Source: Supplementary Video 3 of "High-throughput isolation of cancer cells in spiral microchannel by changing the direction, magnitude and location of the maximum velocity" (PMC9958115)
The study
The authors design a label-free PDMS-on-glass chip, a spiral channel with four loops and one U-turn (500 µm wide, 180 µm high, widening to 900 µm before two outlets). They test it with rigid particles (5 and 15.6 µm, or mixed 2-20 µm hollow glass), then with human breast cancer cells (MCF-7, MDA-MB-231; about 11-22 µm) and white blood cells (6-16 µm).

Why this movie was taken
It appears to be online imaging, in which suspended objects are followed inside the chip while a syringe pump drives the liquid. Single panel, transmitted light, no fluorescent marker; colours carry no label. The caption gives only the video number, so it is unsure whether particles or cells are filmed, which part of the chip is in view, and which flow rate was used (500-2500 µL/min were tested). No scale bar, clock or frame interval is given. The round objects and thread-like structures are not identified.

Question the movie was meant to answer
How do suspended objects move and distribute in this part of the chip during operation?

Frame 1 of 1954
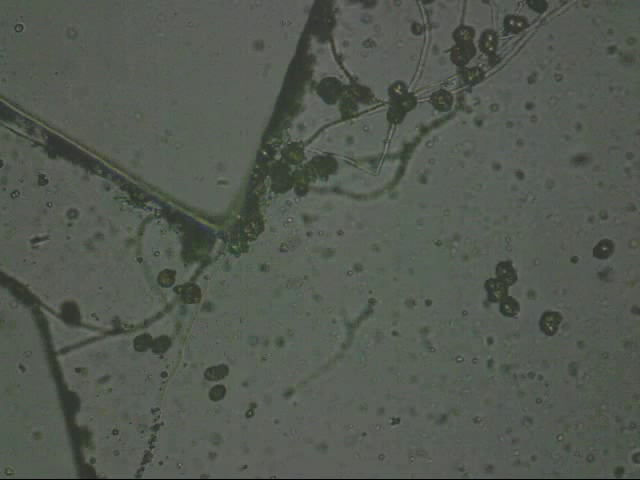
The system is a suspension meeting what is probably the outlet fork of the spiral chip, where a wedge of PDMS splits the widened channel into two branches. In such spirals, inertial lift pushes suspended cells or particles away from the walls while Dean vortices in the curved flow carry them across the channel. Lift rises steeply with diameter, so large tumour cells usually focus near the inner wall, while smaller blood cells are carried elsewhere and leave by the other outlet. The movie can test whether objects arrive here in size-sorted streams and pass cleanly.

At this moment the fork is fouled. Threads span from the wedge tip and walls, and dark, rough round bodies sit on them singly and in clumps, as if the threads act as a net. Other large bodies lie apart in the open channel, among many much smaller ones, with no obvious size-sorted bands. The threads could be fibres or fungal hyphae, and the round bodies cells, glass particles or other contaminants; their look alone cannot decide. Loose objects appear unstreaked, although 500 µL/min would carry them at tens of millimetres per second, so flow is probably slow or stopped, unless the exposure was very short. One frame cannot show motion.

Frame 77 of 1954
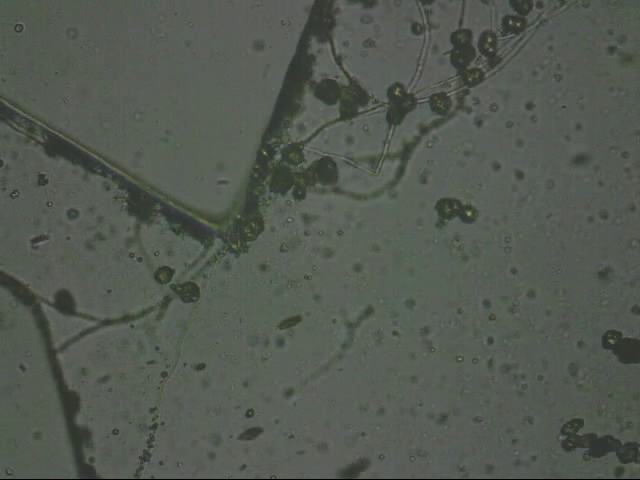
The suspension is flowing slowly through the fork and begins to quicken at the end. Loose large bodies are replaced from one sampled moment to the next, and clumps that can be recognised twice move across the mouth of the netted branch toward the other one, so the flow was slow but not stopped. None of the loose large bodies is caught moving inside the netted branch, so it probably carried little flow. For most of the interval these bodies stay round and sharp; only the last ones are slanted and spindle-like, which suggests faster motion distorted during readout, not deformed cells. Many tiny specks hold their places throughout, so they are probably stuck to the channel surfaces (or lie on the optics).

The threads catch and release cargo. A body lodges beside the pair below the wedge tip, stays for a while, then is gone. A pair drifts into the open channel, stops there, and as the flow quickens shifts by about two body widths and turns, perhaps tethered to something too faint to see. The dark clump under the tip has largely gone, and a similar mass sits further along the wall of the less fouled branch, so drag probably moved it there.

Large bodies pass as singles and clumps across the channel, with no focused stream. Clumping would itself blur size sorting.

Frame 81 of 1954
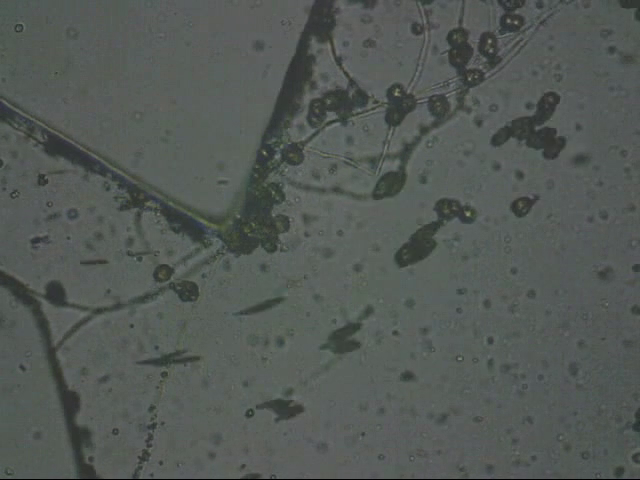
A denser batch of large bodies crosses the fork, mostly as clumps, while the flow speeds up. Bodies in the open channel that were round shortly before are now drawn out and slanted, those held on threads stay round and sharp, and the strongest distortion lies toward the far branch, where liquid probably moves fastest. This supports distortion by motion, not deformed cells.

The extra drag starts to strip the net. Bodies held beside the wedge wall have gone and a larger clump sits at the tip, while several thread-borne bodies shift slightly the same way. They may have slid toward the far branch, which fits a netted branch that still carries little outflow, or newcomers may have replaced them.

The lingering pair in open liquid holds its place as a stretched clump passes or brushes it, so it is attached to something. The oval body at the thread's bend may only be passing. Still no size-sorted stream appears.

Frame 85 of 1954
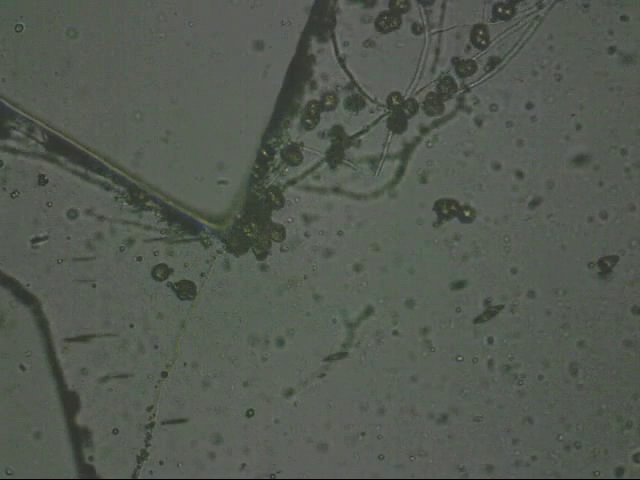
The faster flow rearranges the fork's threads while the dense batch thins to mostly single bodies in the open channel. Large bodies reach the fork in uneven pulses, perhaps because clumps form and break up upstream. The oval body at the thread's bend has gone while the thread keeps its shape, so it was probably passing. The open-channel pair stays put after its neighbour leaves, which strengthens the case that it is anchored.

The thread that spanned the far branch no longer crosses it, and threads now lie along the wedge wall there, trailing downstream. It probably lost its hold under the rising drag and was swept aside, though it could have washed away and been replaced. The two bodies beneath the tip have barely moved without it, so they may adhere to the channel surface and need not have hung from that thread.

In the netted branch, the three-body knot persists while neighbouring bodies rearrange and a clump appears on a thread nearer the tip. The net therefore holds some bodies firmly and others loosely. No size-sorted stream is visible.

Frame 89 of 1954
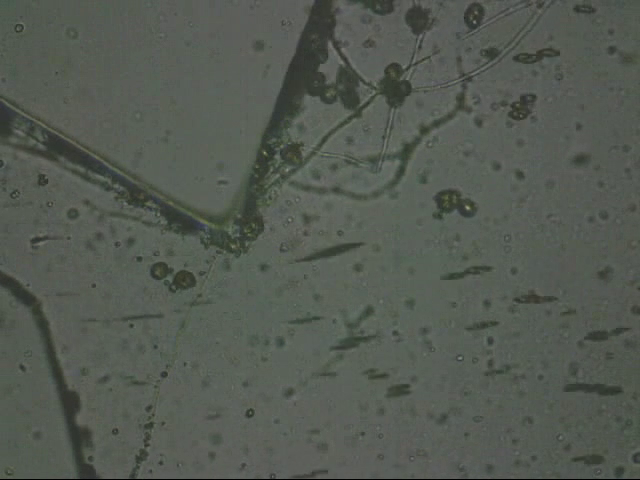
A new dense batch crosses the fork in still faster flow, and the net and wedge tip shed much of their load. The large clump at the tip has shrunk to a ragged remnant, the clump on the thread nearer the tip has left that thread bare, and bodies have gone from the threads beyond the three-body knot. These loads were loosely lodged, and the rising drag probably freed them. The knot holds together but has moved slightly deeper into its branch as its threads shift, so they bend under load. Bodies now beside the wedge wall may have come from the tip or be newcomers.

Distortion has grown throughout the open channel, which points to a general rise in flow, probably from the pump. Bodies in the netted branch look less distorted, so liquid there probably still moves more slowly because the net adds resistance, which would upset the outlet split that sorting relies on. Some flattened clumps there still show their separate round members, so long thin outlines do not mean small bodies. The anchored pair and the two bodies beneath the tip still hold. The batch is spread broadly, with no size-sorted stream.

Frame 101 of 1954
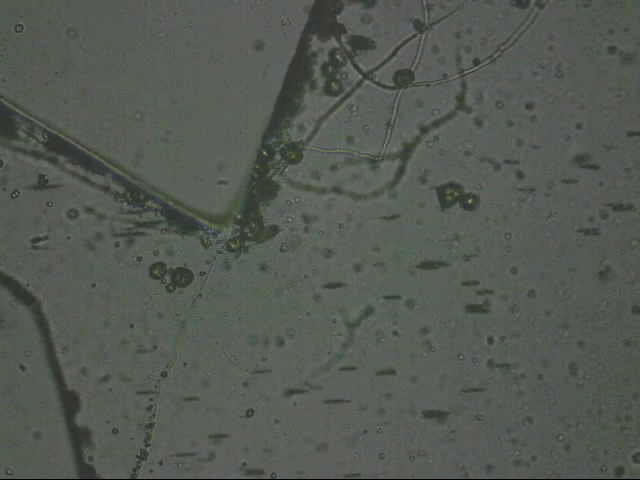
The net sheds its most durable load as the faster flow persists: the three-body knot comes apart, leaving one round body on the thread crossing. My earlier view that this knot was firmly held was too strong. It loosens first, then one body lies just off the crossing with a stretched body beside it, and then both are gone, so weak contacts probably failed in steps under drag. The threads, once gathered at the knot, now cross at separate points, which suggests that the cargo had been pulling or pinning them together and that they sprang back when unloaded.

Capture continues elsewhere. Three bodies settle in a row beside the wedge wall and stay, while fresh dark material builds up at the tip after another load there came and went. A clump over the branched thread's loop passes without lasting capture. The anchored pair holds, although the larger body's outline changes, perhaps by turning or losing attached debris.

Passing bodies now look thin and flat, yet they are about as wide as the round singles seen in slow flow. Row-by-row readout probably squashes fast bodies, so their true size cannot be read from these outlines. They are spread across the whole visible channel, with no size-sorted stream.

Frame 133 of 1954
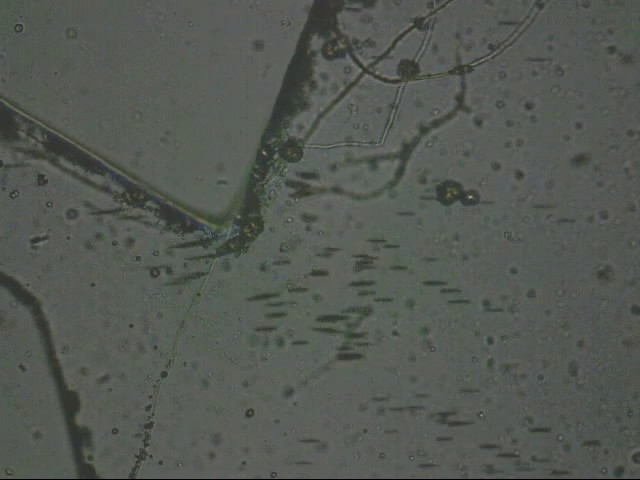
Delivery of suspended bodies nearly stops, then resumes as a dense batch. The few bodies that pass during the lull are still flattened, so the liquid is still moving fast and it is the supply of bodies that falls. The threads in the netted branch still drift gradually deeper into it, so they are either being pushed by the flow or relaxing after losing their load.

The two bodies beneath the tip hold through the lull and go just as the next bodies arrive. Their adhesion was therefore reversible, and a collision or a brief surge in drag probably broke it. The three bodies beside the wedge wall also loosen, leaving one small group deeper along that wall, so my earlier reading that they had stayed was premature. The anchored pair remains, its larger body now rounder, probably through turning or losing debris.

The new batch is mostly single bodies with few large clumps. They look small only because they are so flat; most are nearly as wide as the earlier round singles. Most lie in the open channel and clearer route and few enter the netted branch at this moment, which fits unequal resistance, but they form broad patches and no focused stream.

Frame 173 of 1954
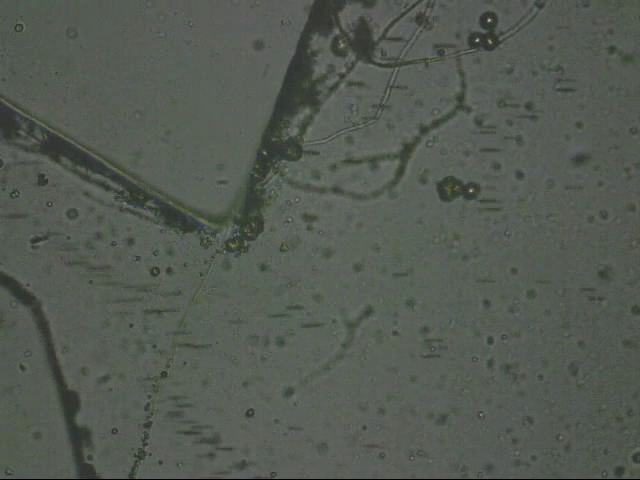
The net in the fouled branch reloads, and bodies now pass through that branch in numbers. A dark clump lodges where the looped and straight threads meet, swells, then shrinks to a smaller mass that stays. The round body at the neighbouring crossing is lost, while three smooth, bright-centred bodies lodge together on the outer thread. Over the interval the looped thread shifts deeper into the branch and the pale thread's sharp bend opens, probably because drag on the linked threads and their cargo pulls them downstream. Dark material also gathers between the straight thread and wedge wall.

The trio looks smoother than the rough clumps, so at least two kinds of object may be present, perhaps beads, bubbles or single cells. The branched thread beneath the net has kept its place since the first frame; its branching suits hyphae, but aggregated fibres could look similar.

Flattened bodies occupy both routes, so the quicker flow now drives traffic through the net, and my earlier inference that the net diverts most of it was too strong. Distortion levels off, so the flow has probably reached a new steady rate. The anchored pair holds, and no focused stream appears.

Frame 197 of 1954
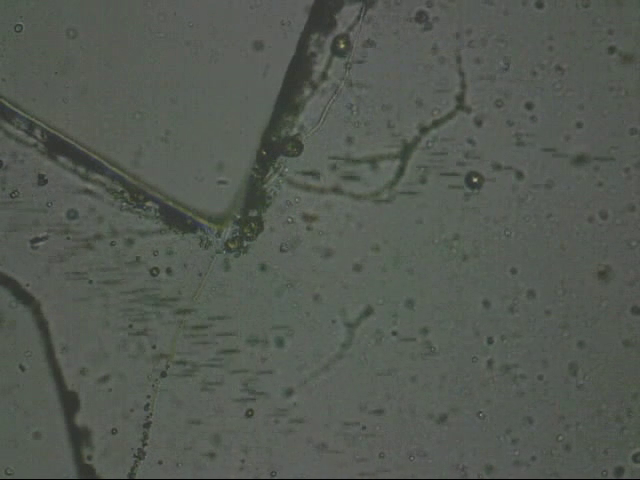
The fouled branch clears abruptly when a mechanically linked part of the net gives way. The looped thread, its clump and the smooth trio on the outer thread disappear together after holding still, while the pale thread straightens and swings toward the wedge wall, pointing into the branch. They probably shared a foothold that failed under accumulated drag and carried the cargo away, most likely deeper into the branch, though the departure itself was not caught. The branched thread stays put throughout, so it probably adheres to a channel surface.

Before this, the anchored pair separates in two steps: the rough body pivots about a quarter turn around the smooth one and is then gone, leaving the smooth body in place. The smooth body was therefore the anchor, and the rough one was held only through contact with it.

A fresh pulse of bodies arrives as the net clears, and a few are briefly drawn out more. Typical distortion is otherwise unchanged, so a lasting rise in flow is unlikely; a short surge or slow fatigue of the foothold remains possible. Bodies still spread across most of the visible channel, with the densest part toward the clearer branch.

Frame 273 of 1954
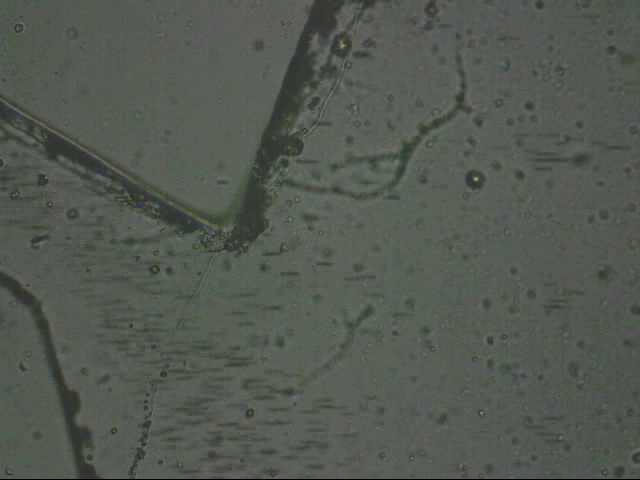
The bodies begin to crowd toward one side of the channel, the wall that leads into the clearer branch. Soon after the faster flow set in they spanned more than twenty large-body widths; most now fit within about thirteen, and fewer take the formerly netted branch although its net is gone. This is what inertial focusing would look like as it develops in faster flow, though a change in what the pump delivers could also thin the far side. The net therefore cannot explain the bias, as I once suggested. The band is still loose.

The structures that survived the tearing stay put. The branched thread, the smooth anchored body and the beaded thread across the clearer branch barely move. Bodies pass over the beaded thread without visibly adding to its load, so it probably lies on a channel surface, outside the main stream.

The wedge tip is remodelled. Dark material briefly bulges into the flow and is lost, the bright-centred bodies there disappear or are buried, and a compact, granular deposit remains. Flow divides and slows at such a tip, so bodies can stick where protruding clumps shear off. A few dark bodies also lodge beside the wall in the formerly netted branch.

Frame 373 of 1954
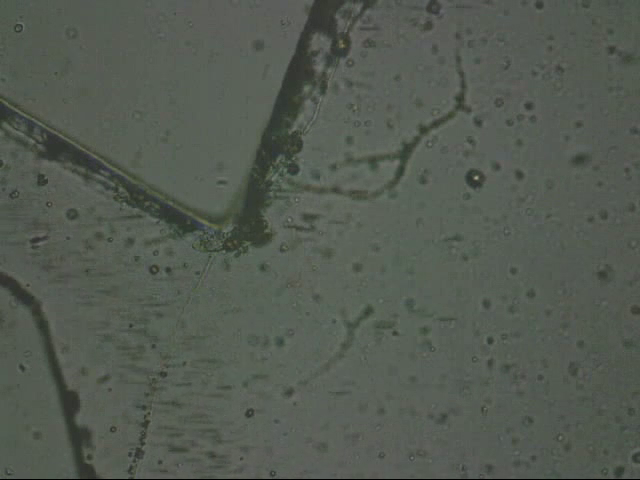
The stream of bodies narrows further toward the wall of the clearer branch, and few now enter the other one. Each flattened outline lies across the stream's path, which runs up along that wall, so the outlines are not trails of motion and still hide body size. The side of the band facing the wall has hardly moved, while the far side has drawn in, leaving much of the channel nearly free of visible bodies. Arrivals come in a dense pulse and thin afterwards.

The wedge tip goes through a cycle of capture and shedding. Dark material builds up on the tip's face toward the open channel, swells into a broad mass during the pulse, then is lost abruptly down to the granular base. A smaller mass is already regrowing there. Slow liquid near the dividing point probably lets bodies stick to the wall and to each other, until the mass protrudes into faster flow and drag exceeds its weak adhesion. The base survives, so material touching the wall is held more firmly than the overgrowth.

Farther along the same wall, a dark body newly lodges beside the older deposit, downstream of the tip. The branched thread and smooth body stay anchored, while the beaded thread may gain a little material.

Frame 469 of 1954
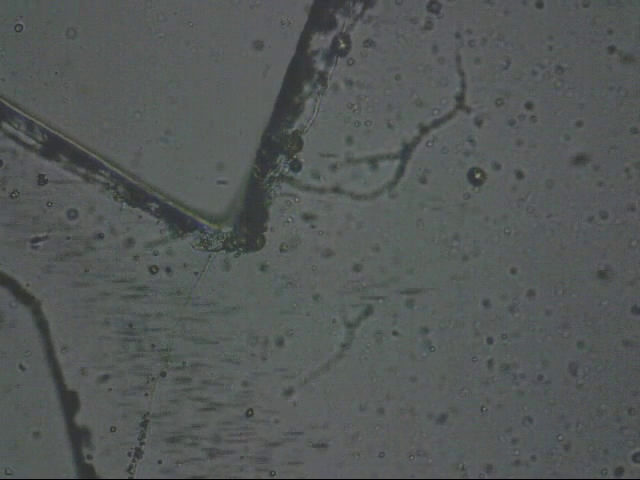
The fork carries a more even supply of bodies, confined to a band along the wall of the clearer branch. Streaks lie there at every sampled moment, and very few appear in the formerly netted branch. Half of the bodies fit within about four large-body widths, with a looser fringe toward the open channel and an almost clear layer next to the wall. Such a wall-free band fits lift pushing bodies off the wall in fast flow. The bias has outlasted both the net's loss and the changing tip load, which favours a cause upstream of the fork.

The wedge tip keeps remodelling on a smaller scale. Dark material briefly juts into the flow, is trimmed back, then regrows as a compact, rounded lobe on the open-channel face. Weak adhesion and shear probably keep this overgrowth in rough balance.

The beaded thread loses some beads from its middle, leaving a gap between one isolated body and the cluster nearer the channel wall. My suggestion that it was gaining material is not supported, and flow evidently still reaches it.

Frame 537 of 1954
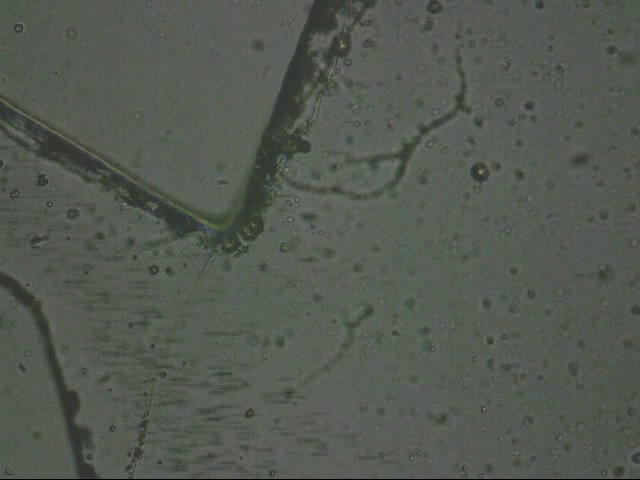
The wedge tip loses part of the deposit I had thought firmly held: its granular base thins on the clearer-branch side, and the rounded lobe gives way to two bright-centred round bodies that then stay. The loss and exposure happen early, followed by a long quiet hold. Shear probably stripped the loose covering in steps and uncovered bodies buried earlier, though newcomers could also have lodged there. My view that wall contact protects the base was therefore too strong.

Along the wall of the formerly netted branch, the separate dark body slides step by step away from the tip until it touches the older deposit and rides against it as a lump. The smooth anchored body shifts the same way, deeper toward that branch, while neighbouring specks stay fixed. Both attachments therefore creep downstream under drag instead of holding rigidly.

A few streaks briefly enter the formerly netted branch, so that route remains open. Most bodies travel in the band along the clearer branch's wall, now within about nine large-body widths, and the rearranged tip does not disturb it.

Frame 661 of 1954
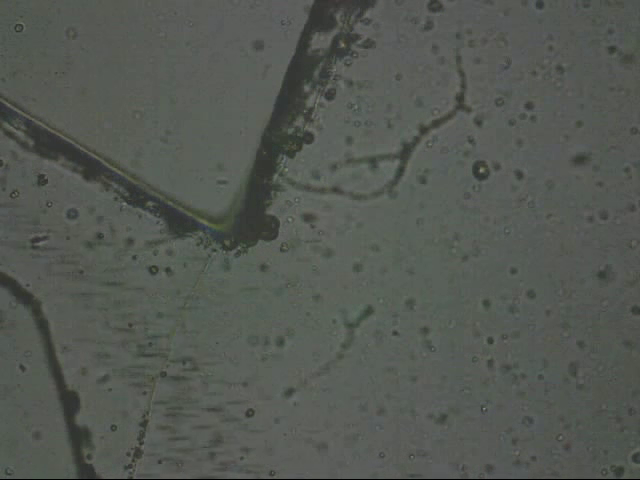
The wedge is fouling again, now mostly on the side facing the formerly netted branch. Dark material first covers the outer of the two bright-centred bodies at the tip. After a long hold, rounded, dark bodies lodge there together late in the interval, forming a lobe that juts into the flow, so the pair was not lastingly exposed. Several more round bodies now line the same wall deeper in that branch, some in places that were bare. They probably arrived as a brief pulse of larger bodies, sticking where wall flow is slow and earlier deposits offer contact, though bodies shed upstream on this wall could have relodged.

Bodies therefore still enter this branch, and the streaks may understate its traffic if objects there are out of focus or too blurred to see. The dark body beside the older deposit continues to slide slowly past it, away from the tip.

The main stream stays confined to its band along the clearer branch's wall and becomes somewhat sparser. The branched and beaded threads hold, and the smooth body shifts only slightly.

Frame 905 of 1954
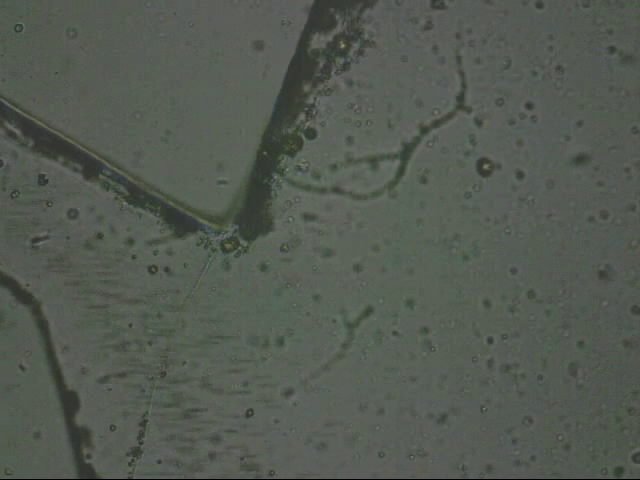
The wedge tip sheds its new load again. The lobe of rounded bodies facing the formerly netted branch holds at first, begins to break up, and is then lost down to a low dark patch, with little further change at the tip afterward. The bodies had arrived together and probably adhered mainly to each other, so once contacts failed, drag could remove most of them. A bright-centred body is uncovered at the tip and stays put, which supports my earlier view that such bodies are buried beneath looser material and held more firmly.

Farther along that wall, several round bodies have also gone, leaving a finer, granular deposit and the one dark body that has crept past the older deposit. Their capture was therefore partly reversible too.

Bodies in the clearer branch become somewhat denser after the lobe is lost, but its loss need not be the cause, since supply has fluctuated throughout. They keep to the band along its wall, and hardly any are seen in the other branch. The branched and beaded threads hold, and the smooth anchored body creeps a little deeper toward that other branch.

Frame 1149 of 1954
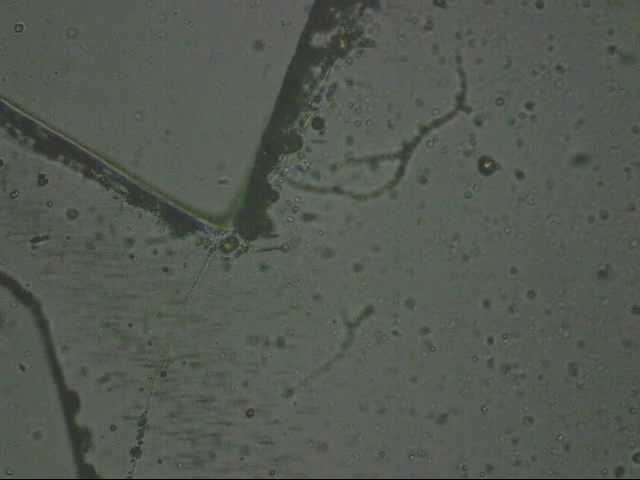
The wedge tip runs through repeated, smaller rounds of capture and loss instead of rebuilding its large lobe. Dark material swells on the side facing the formerly netted branch and partly covers the bright-centred body, then is trimmed. Paired rounded lobes appear, shrink, and give way to the compact lumps now present. Loose newcomers probably adhere in the slow wall flow until they protrude far enough for drag to remove them. The bright-centred body is uncovered again in the same place, which supports firmer attachment beneath this turnover.

Deeper along that wall, the prominent dark body moves a short way farther into the branch, continuing its slow slide downstream, and a pale strand becomes visible beside the deposit, either uncovered or newly caught. A ring-like body in the clearer branch stays fixed through the early part of the interval and then vanishes while its small neighbour remains, so its adhesion was reversible.

The stream is now a settled band about seven large-body widths across, held off the wall by a clear layer about half as wide. It is several bodies wide, so it is focused only in part.

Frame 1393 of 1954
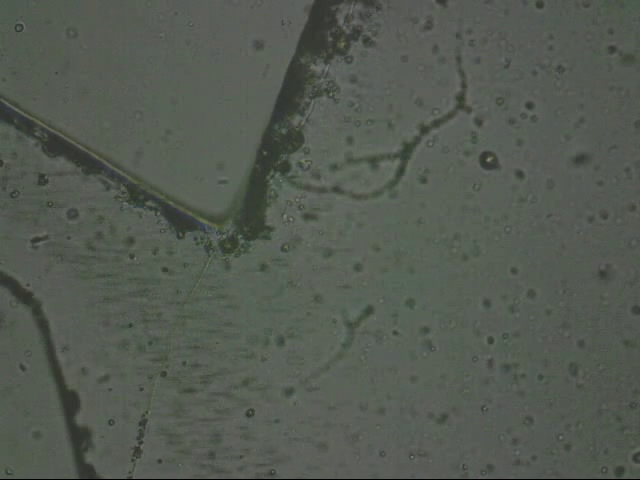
The wedge tip holds its compact lumps through more than half of the interval, then sheds them abruptly. A second bright-centred body shows beside the first just afterward, much like the pair seen earlier, but it is later obscured or lost. The remaining one gathers small dark bodies, and a ragged patch stays on the side toward the formerly netted branch. Firmly held bodies probably form a sticky base that loose material repeatedly covers until drag strips it.

Not everything leaves at once. A rounded lump beside the tip slides along the wall, away from the tip, and comes to rest at the branched thread's end. The prominent dark body farther along is still in place as this happens and breaks away only later, so these are two different bodies, both moving with the outflow. Weakly held bodies therefore seem to roll or slide downstream along this wall before they are lost. A cluster of small round bodies remains near the place it left.

The band of bodies along the clearer branch's wall is unaffected by this turnover, and the threads and smooth body hold.

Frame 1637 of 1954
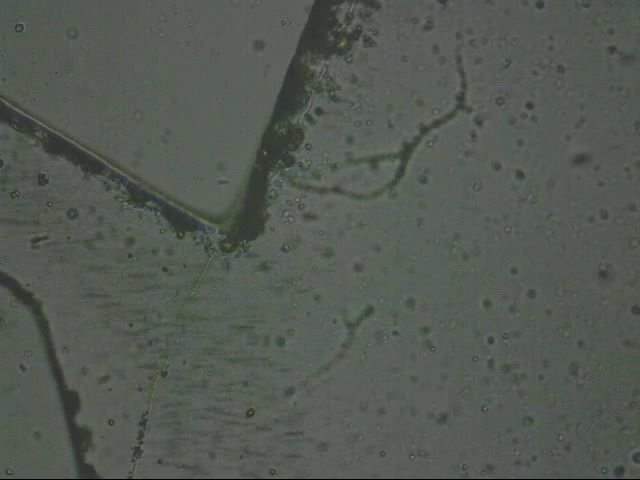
The smooth anchored body finally lets go. After creeping by about its own diameter over the whole preceding stretch, it slides half a diameter deeper toward the formerly netted branch in a short run, shedding a small dark particle on its trailing side, and is then gone at almost full size. Neighbouring specks and the branched thread stay fixed, so its own attachment probably failed by slow slip under drag. If it was a bubble, slow dissolution fits poorly, because it did not visibly shrink first. My reading of it as a lasting anchor was too strong.

The wedge tip meanwhile runs another capture cycle. A lobe appears on the side toward the formerly netted branch, is trimmed, and returns as a larger pair of rounded lobes that crowd the bright-centred body. When these are shed, dark bodies appear at once beside the older deposit deeper along that wall, so they were probably shed from the tip and caught again downstream. A compact patch and the bright-centred body remain, which again suggests weak cohesion over a firmer base.

Bodies in the clearer branch keep to their band along its wall.

